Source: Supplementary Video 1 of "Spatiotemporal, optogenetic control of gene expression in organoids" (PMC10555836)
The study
The authors build light-controlled gene switches and ways of aiming light at chosen regions, and test them in cultured human cells and neural organoids, including with the signalling gene Sonic Hedgehog (SHH).

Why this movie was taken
It is part of testing localised SHH stimulation in flat cultures of human induced pluripotent stem cells. The cells carry a split Cre recombinase designed to assemble under blue light (the system also needs doxycycline) and a cassette that makes RFP by default; if Cre cuts out the RFP part, the cell instead makes a green reporter (NeonGreen) together with SHH. A scanning laser illuminated one square region overnight (roughly 16 h). Three panels, shown in inverted grey (darker means brighter fluorescence): left, RFP in the whole field, and middle, green channel in the whole field, both taken at the end of stimulation; right, the stimulated square enlarged, green channel, over time. Scale bar 100 µm (left panel). The frame interval is not stated and no clock is printed.

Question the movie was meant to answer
Does green reporter signal change in the illuminated square during stimulation, when and in which cells, and how does the square compare with the rest of the field at the end?

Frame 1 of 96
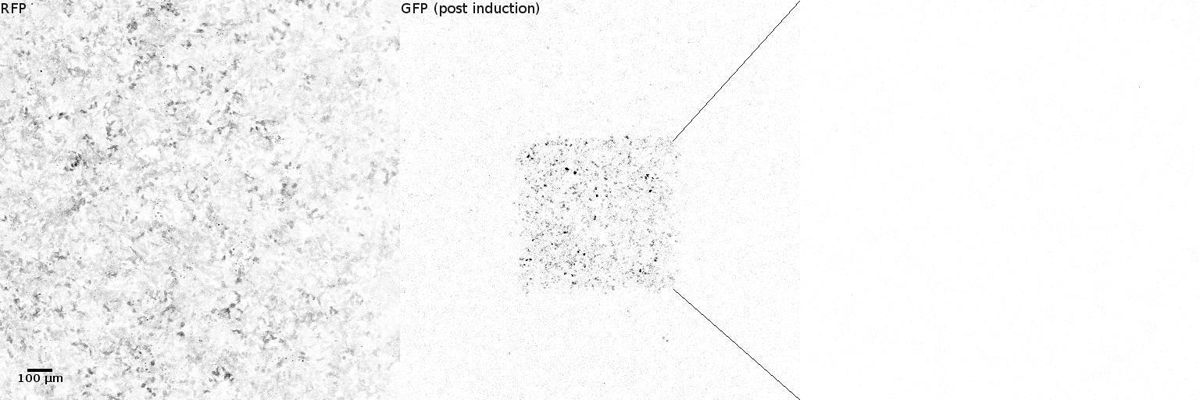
This sheet of human induced pluripotent stem cells carries a genetic switch thrown by light. Each cell makes RFP by default. Blue light should bring the two halves of Cre together, with doxycycline also required, probably to express the Cre components. Assembled Cre then cuts out the RFP segment, so the cell makes NeonGreen and SHH instead. The cut is permanent and inherited, but NeonGreen must still be transcribed, translated and matured, so signal should lag behind recombination. NeonGreen reports the switch; SHH itself, a secreted signal that could reach unswitched neighbours, is not seen here.

At the start, cells in the target square show almost no NeonGreen, only faint background, so there is little sign of leaky recombination before light. The whole-field panels already show the outcome: NeonGreen-positive cells fill a sharp-edged square, with only rare specks outside, although RFP-expressing cells extend across the field. Within the square, only scattered cells are bright, so response is mosaic. RFP, itself uneven between cells, shows no obvious gap there, plausibly because many cells remain unswitched and existing RFP outlasts excision. The time series will test when, and in which cells, NeonGreen appears.

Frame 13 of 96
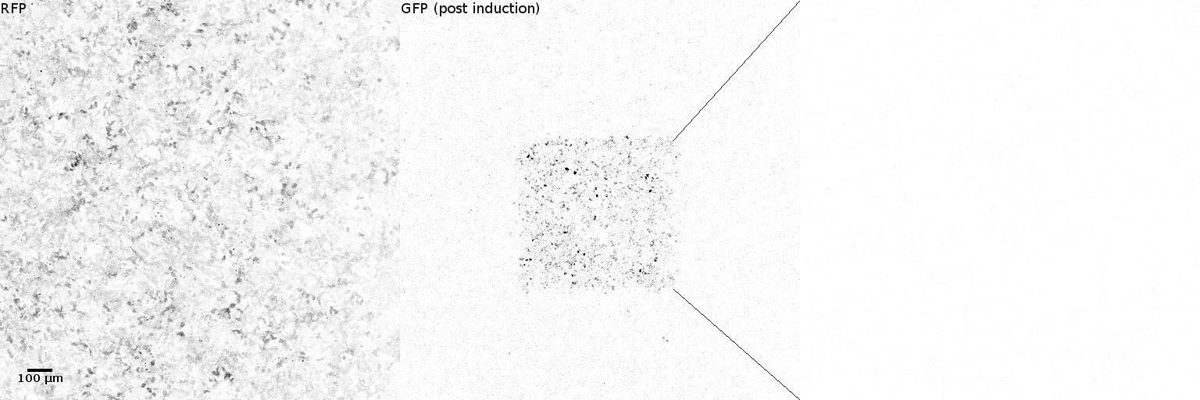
The cells in the illuminated square are still in the silent phase of the switch: none has built up NeonGreen clearly above the faint background. The few specks that appear do not persist from one time point to the next, so they are more likely noise or drifting debris than cells switching on.

If the movie spans the roughly 16 h stimulation evenly, this stretch covers about the first 2 h. A silent start of that length fits the steps that must come first: Cre halves pairing, enough active Cre accumulating to cut the cassette, then transcription, translation and NeonGreen maturation. Some cells may therefore already have recombined without showing it, but the reporter cannot separate slow cutting from slow reporter build-up. The continued lack of signal also strengthens the case that few, if any, cells here carried NeonGreen from leaky recombination before the light.

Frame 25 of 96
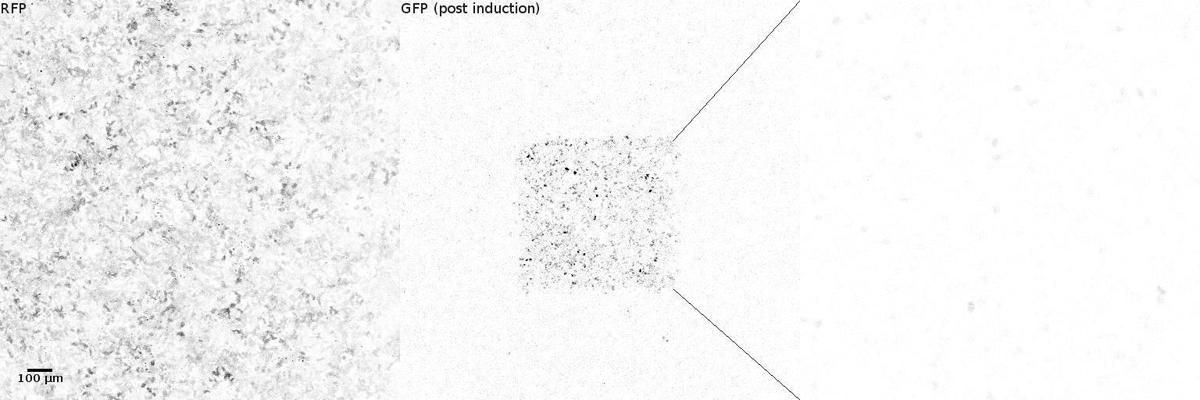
The first cells in the square are now making NeonGreen, so the silent phase has ended for a small minority. Two cells toward one edge of the square emerge first, barely above background. They then strengthen steadily in place while other scattered cells join them. Unlike the earlier specks, these signals persist and grow, as expected if each cell has cut its cassette and is accumulating reporter; drifting debris would not do this.

If the frames evenly span about 16 h, first detection falls near 2.5-3 h and this frame near 4 h. Cre must have cut earlier in these cells, since NeonGreen had to be made and matured first.

Onset is staggered, and early responders are mostly isolated among dark neighbours under the same scan. This suggests that cells differ internally, probably in Cre-half levels, cassette access or expression strength. Most remain dark, whether uncut or still below detection.

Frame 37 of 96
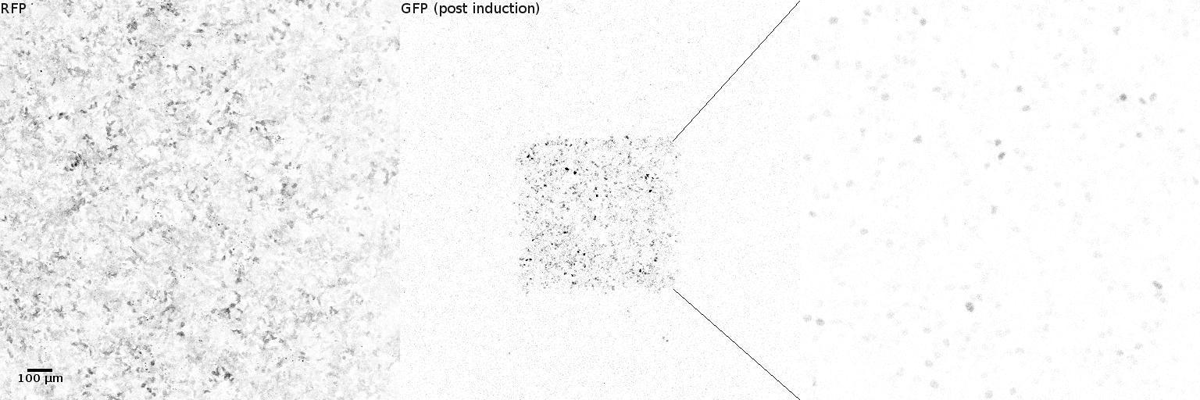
The switched cells are steadily filling with NeonGreen while a second, larger group crosses the detection threshold, so the square now holds roughly 100 positive cells instead of about 20. If the frames evenly span about 16 h, this is roughly 4 to 6 h. The early cells keep brightening with no plateau, as expected if each excised cassette is transcribed continuously and NeonGreen is made faster than it is lost or diluted.

Brightness does not simply record who started first. In one close pair, the initially fainter cell catches up with its partner and then passes it, so accumulation rates differ too, probably through cassette expression or copy number.

Newly positive cells appear throughout the square rather than spreading outward from the first ones, which fits each cell throwing its own switch. Positive cells shift only slightly, and none clearly divides, so the rising count comes from new cells becoming detectable, not from growth of switched clones. Whether the latecomers cut later or express more slowly remains unresolved.

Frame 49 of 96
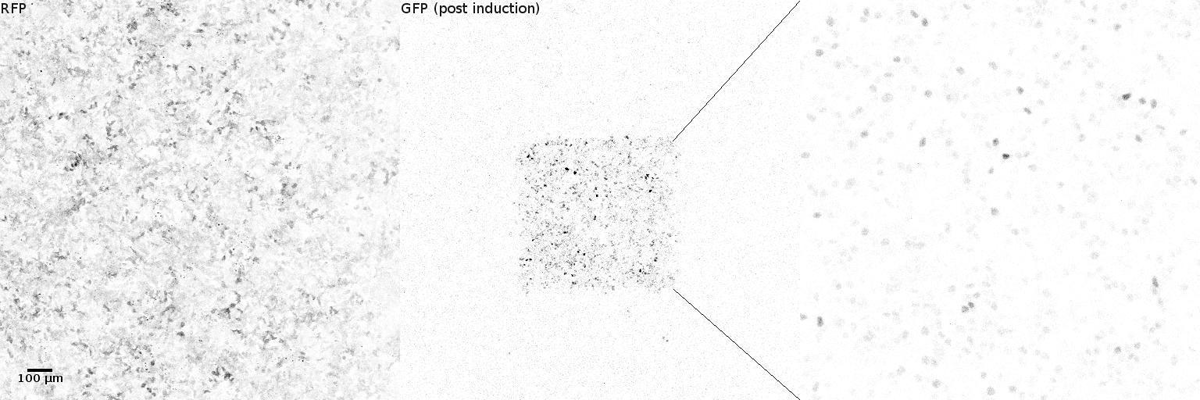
A switched cell divides and hands its NeonGreen to both daughters. One of the brighter early responders first becomes compact. Its signal then spreads into a large, pale disc, and two smaller positive bodies replace it, lying side by side. The likely reading is that NeonGreen is concentrated in the nucleus, disperses through the rounded cell when the nuclear envelope breaks down, and re-enters the daughter nuclei. A histone-bound reporter would instead stay on the chromosomes. If the frames evenly span about 16 h, this takes roughly 40 min around 7-8 h, a plausible pace for mitosis. So stimulation and switching did not stop this cell from cycling, and the daughters should also inherit the cut cassette.

Division still explains little of the rising count: many faint cells emerge separately across the square while established ones mostly strengthen. The cell that overtook its partner is now small and compact, so concentration of its signal, not only faster synthesis, may contribute to its brightness.

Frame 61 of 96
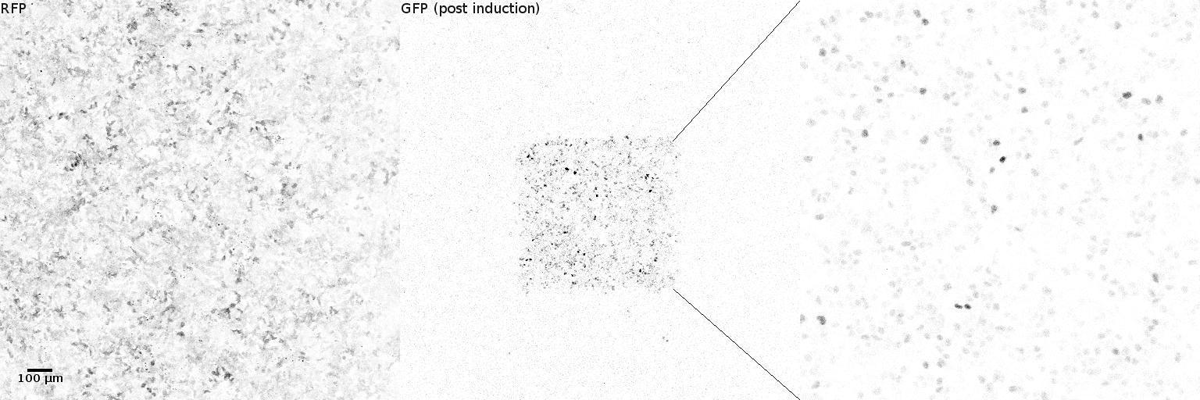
The population is becoming a graded mosaic: a few cells are rich in NeonGreen, while a growing crowd of weakly positive cells surrounds them. Faint cells now emerge singly and in loose clusters across much of the square, so the bright minority understates how many cells have switched. If the frames evenly span about 16 h, this is roughly 8-10 h. The faint cells probably cut late or express weakly.

Switched cells are also dividing more often. At least four moderately positive cells spread into large, pale discs and are replaced by two smaller bodies, repeating the earlier mitosis and placing sister pairs among the positive cells. Most new signal still comes from separate sites.

The two daughters of that first visible division darken nearly in step, shrink and come to lie end to end. Similar levels suit sisters that inherited the same cut cassette and shared their mother's NeonGreen. Renewed synthesis and concentration in small bodies probably both add to their brightness. The compact cell that overtook its partner stretches into a two-lobed shape, then rounds up again as one body, so it did not visibly divide. Crowding, or early shrinkage toward death, could explain this; no fragmentation is visible.

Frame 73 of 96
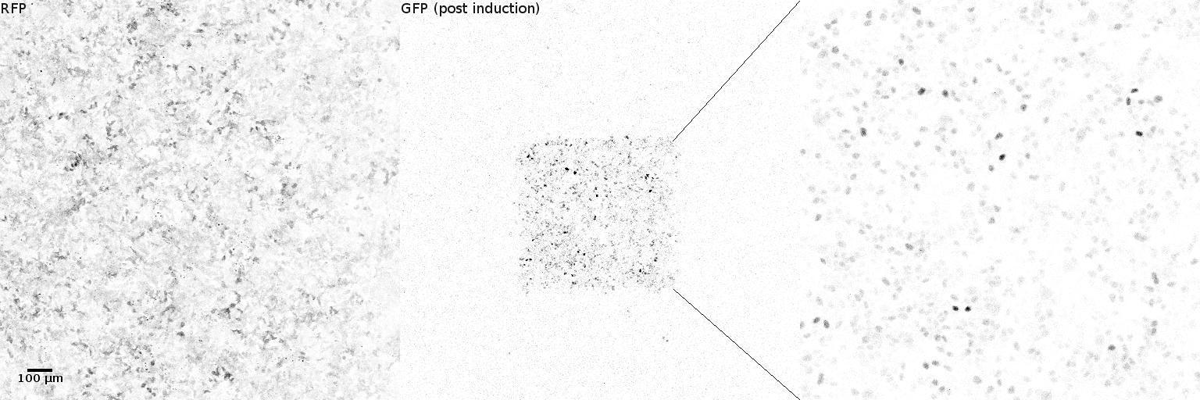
Division is now visibly redistributing NeonGreen among strongly switched cells. At least four of them go through the sequence seen earlier: the compact signal spreads into a large, pale disc for about 20-40 min, then two smaller bodies appear and move apart. This repetition strengthens the case that NeonGreen is mostly nuclear and is released at mitosis. Summed signal hardly changes as a cell becomes a disc, so the paling is dilution through the cell, not loss. Daughters that start paler than their mother regain signal over the next few time points, probably as NeonGreen returns to the nuclei and the inherited, cut cassette keeps producing it. If the frames evenly span 16 h, this is about 10-12 h.

Switched cells therefore keep cycling under the scan, and division adds some positive cells. Most of the rise still comes from faint cells strengthening at many separate sites.

The two sisters from the first visible division now part, leaving a clear gap. Each holds about as much NeonGreen as their mother did before dividing, so both have nearly doubled their share in some 4 h. Small, intense bodies are thus expected of productive daughters and need not signal stress. The overtaking cell also stays compact, and none of the three fragments, which weakens but does not exclude early death.

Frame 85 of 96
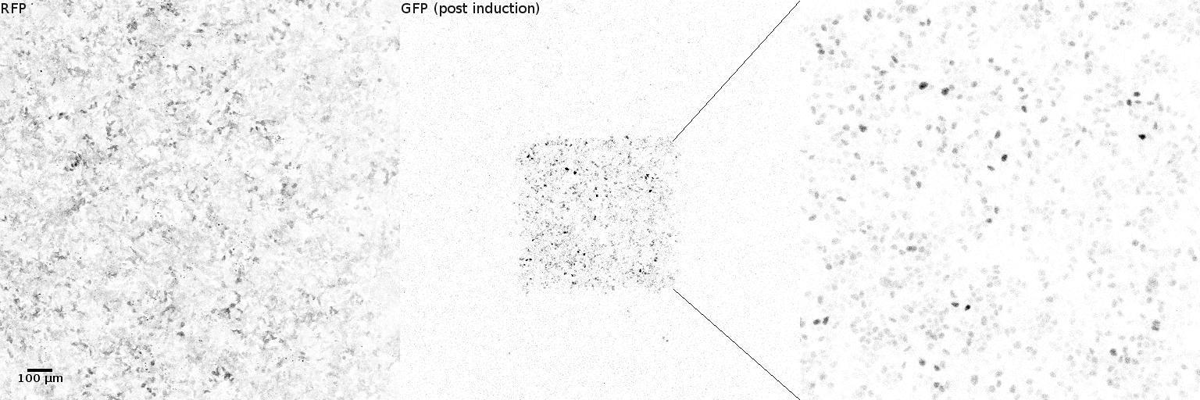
The switch is now broadening, with the main gain in the weakly positive majority rather than the bright minority. Faint, oval, nucleus-sized signals strengthen and multiply across much of the square: roughly 680 cells are now detectable, and the 25 brightest supply only a small part of the added signal. Many cells have probably cut their cassette and are slowly accumulating NeonGreen, though the reporter still cannot separate late cutting from weak expression. If the frames evenly span 16 h, this is about 12-14 h, with no overall plateau. Further cells divide through the same pale-disc stage.

The brightest cells no longer behave alike. Two strong, close neighbours keep gaining signal, by roughly 40-50%, while other strong cells, including the overtaking cell and its partner, nearly level off. The sisters from the first visible division also hold nearly steady. One of them lengthens and looks paler at the end, but its total NeonGreen falls only about 10%, so spreading explains much of the change and there is no sign of death. A plateau could mean that loss or bleaching now balances synthesis, or that expression has slowed.

Some patches remain nearly empty of NeonGreen, either because cells there are sparse or because they have not visibly switched. The NeonGreen series alone cannot tell which.

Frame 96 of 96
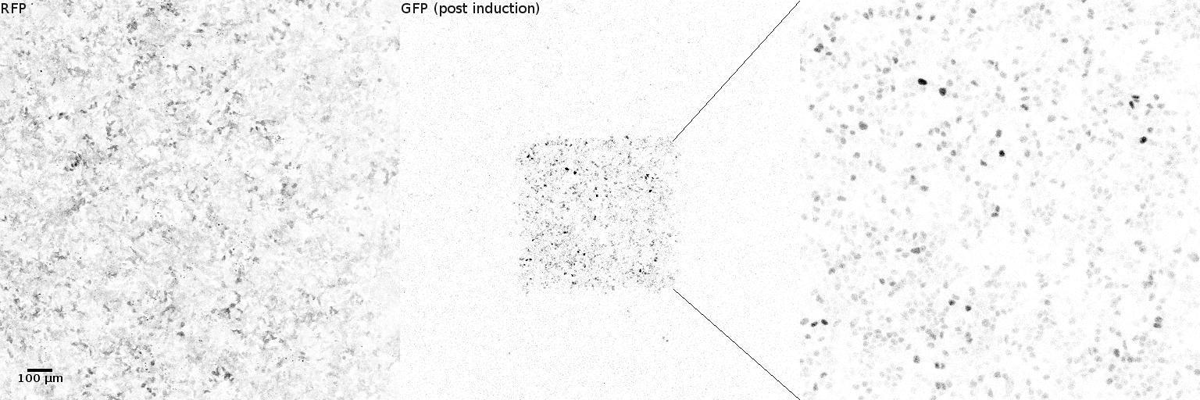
The switch ends its light exposure still broadening, with no common plateau: many weakly NeonGreen-positive cells persist or strengthen modestly, and the two strong close neighbours gain further. Several moderately positive cells also divide, each large pale disc giving way to two small bodies, so cycling is not confined to the strongest expressers.

Two positive cells that move together until they touch are sisters, born in a division about 4 h earlier and apart since; switched daughters can therefore separate and meet again. The sisters from the first visible division stay near a steady level: the elongated one becomes compact again and recovers, while the other changes by only a few per cent. This argues against either dying.

At the end, NeonGreen is dense inside the square and nearly absent outside, falling to background within about 40 µm of the border, although RFP-positive cells also lie beyond it. That supports light-confined recombination with little leak. RFP shows no matching gap, so the fraction switched cannot be read from its loss. Within the square, however, NeonGreen-poor patches are also RFP-poor, and the strongest NeonGreen cells tend to sit where RFP is strong. Empty patches are thus more likely sparse or weakly expressing than full of unswitched RFP-rich cells. SHH delivery and any response of neighbours remain untested here.

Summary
These human induced pluripotent stem cells carry a one-way genetic switch. Blue light, with doxycycline present, should assemble split Cre, which cuts out RFP so that the cell makes NeonGreen and SHH. Times assume the 96 frames evenly span about 16 h (about 10 min each); no clock is shown. Cells in the illuminated square stay silent for about 2.5 h, as expected if Cre must assemble and cut before NeonGreen is made and matures. The first scattered cells emerge at about 2.5-3 h, and about 20 are clear by 4 h (frame 25). Roughly 100 are positive by 6 h, and by 8 h (frame 49) more than 250, mostly faint around a few strong ones. From 8 to 16 h the weak majority grows in number and strength without a common plateau, reaching roughly 770 detectable cells, while some strong cells level off. Positive cells also divide repeatedly, adding daughters that refill with NeonGreen, but most of the rise comes from separate cells becoming detectable. At the end NeonGreen fills the square as a graded mosaic.

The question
Yes, NeonGreen rises in the illuminated square: it is nearly absent in frame 1, sparse by frame 25, widespread by frame 49 and still broadening at frame 96. Positive cells are scattered throughout and differ greatly in strength. The endpoint panel, identical in every frame, shows a positive square whose signal falls to background within about 40 µm, and only rare specks outside, although RFP-expressing cells extend across the field. The movie answers onset and spatial confinement clearly, but which cells switch only partly. It cannot date the Cre cut or give the fraction switched, because RFP shows no matching gap and unswitched cells are unseen. The unlit surroundings act as an endpoint dark control in the same dish, but they have no time course, and no doxycycline-free control is shown. SHH is untested.

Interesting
First, NeonGreen seems concentrated in nuclei: in dividing cells it spreads into a pale disc, then reappears as two compact bodies, while its summed signal hardly changes as the disc forms. Fairly confident. It may carry a nuclear localisation signal; a DNA dye and membrane marker would test this, and the signal could then time mitosis.

Second, expression grades from a few strong cells to a weak majority, and onset does not fully predict brightness. Strong NeonGreen cells tend to lie where endpoint RFP is strong: the brightest sixth sit at nearly twice the square's mean RFP, the dimmest sixth below it. This favours differences in cassette expression or copy number, with moderate confidence. The RFP panel is coarse, and some NeonGreen leaking into the RFP channel is not excluded, although RFP is no higher inside the square than outside. Cre-half levels or cell-cycle stage could contribute. Tracking single cells with a Cre-half tag and RFP from the start, then sorting bright and faint cells for copy number and excision, would separate these.

Third, some strong cells stop gaining NeonGreen while others keep rising. One compact, intense pair are sisters from the first clearly visible division; each recovers about its mother's level within some 5 h, then holds nearly steady without fragmenting. The plateau is clear, its cause is not: loss, bleaching by the repeated scan or slowed expression could balance synthesis, while death looks unlikely. Blocking translation to measure NeonGreen loss, varying the imaging dose, and a live caspase dye would distinguish them.

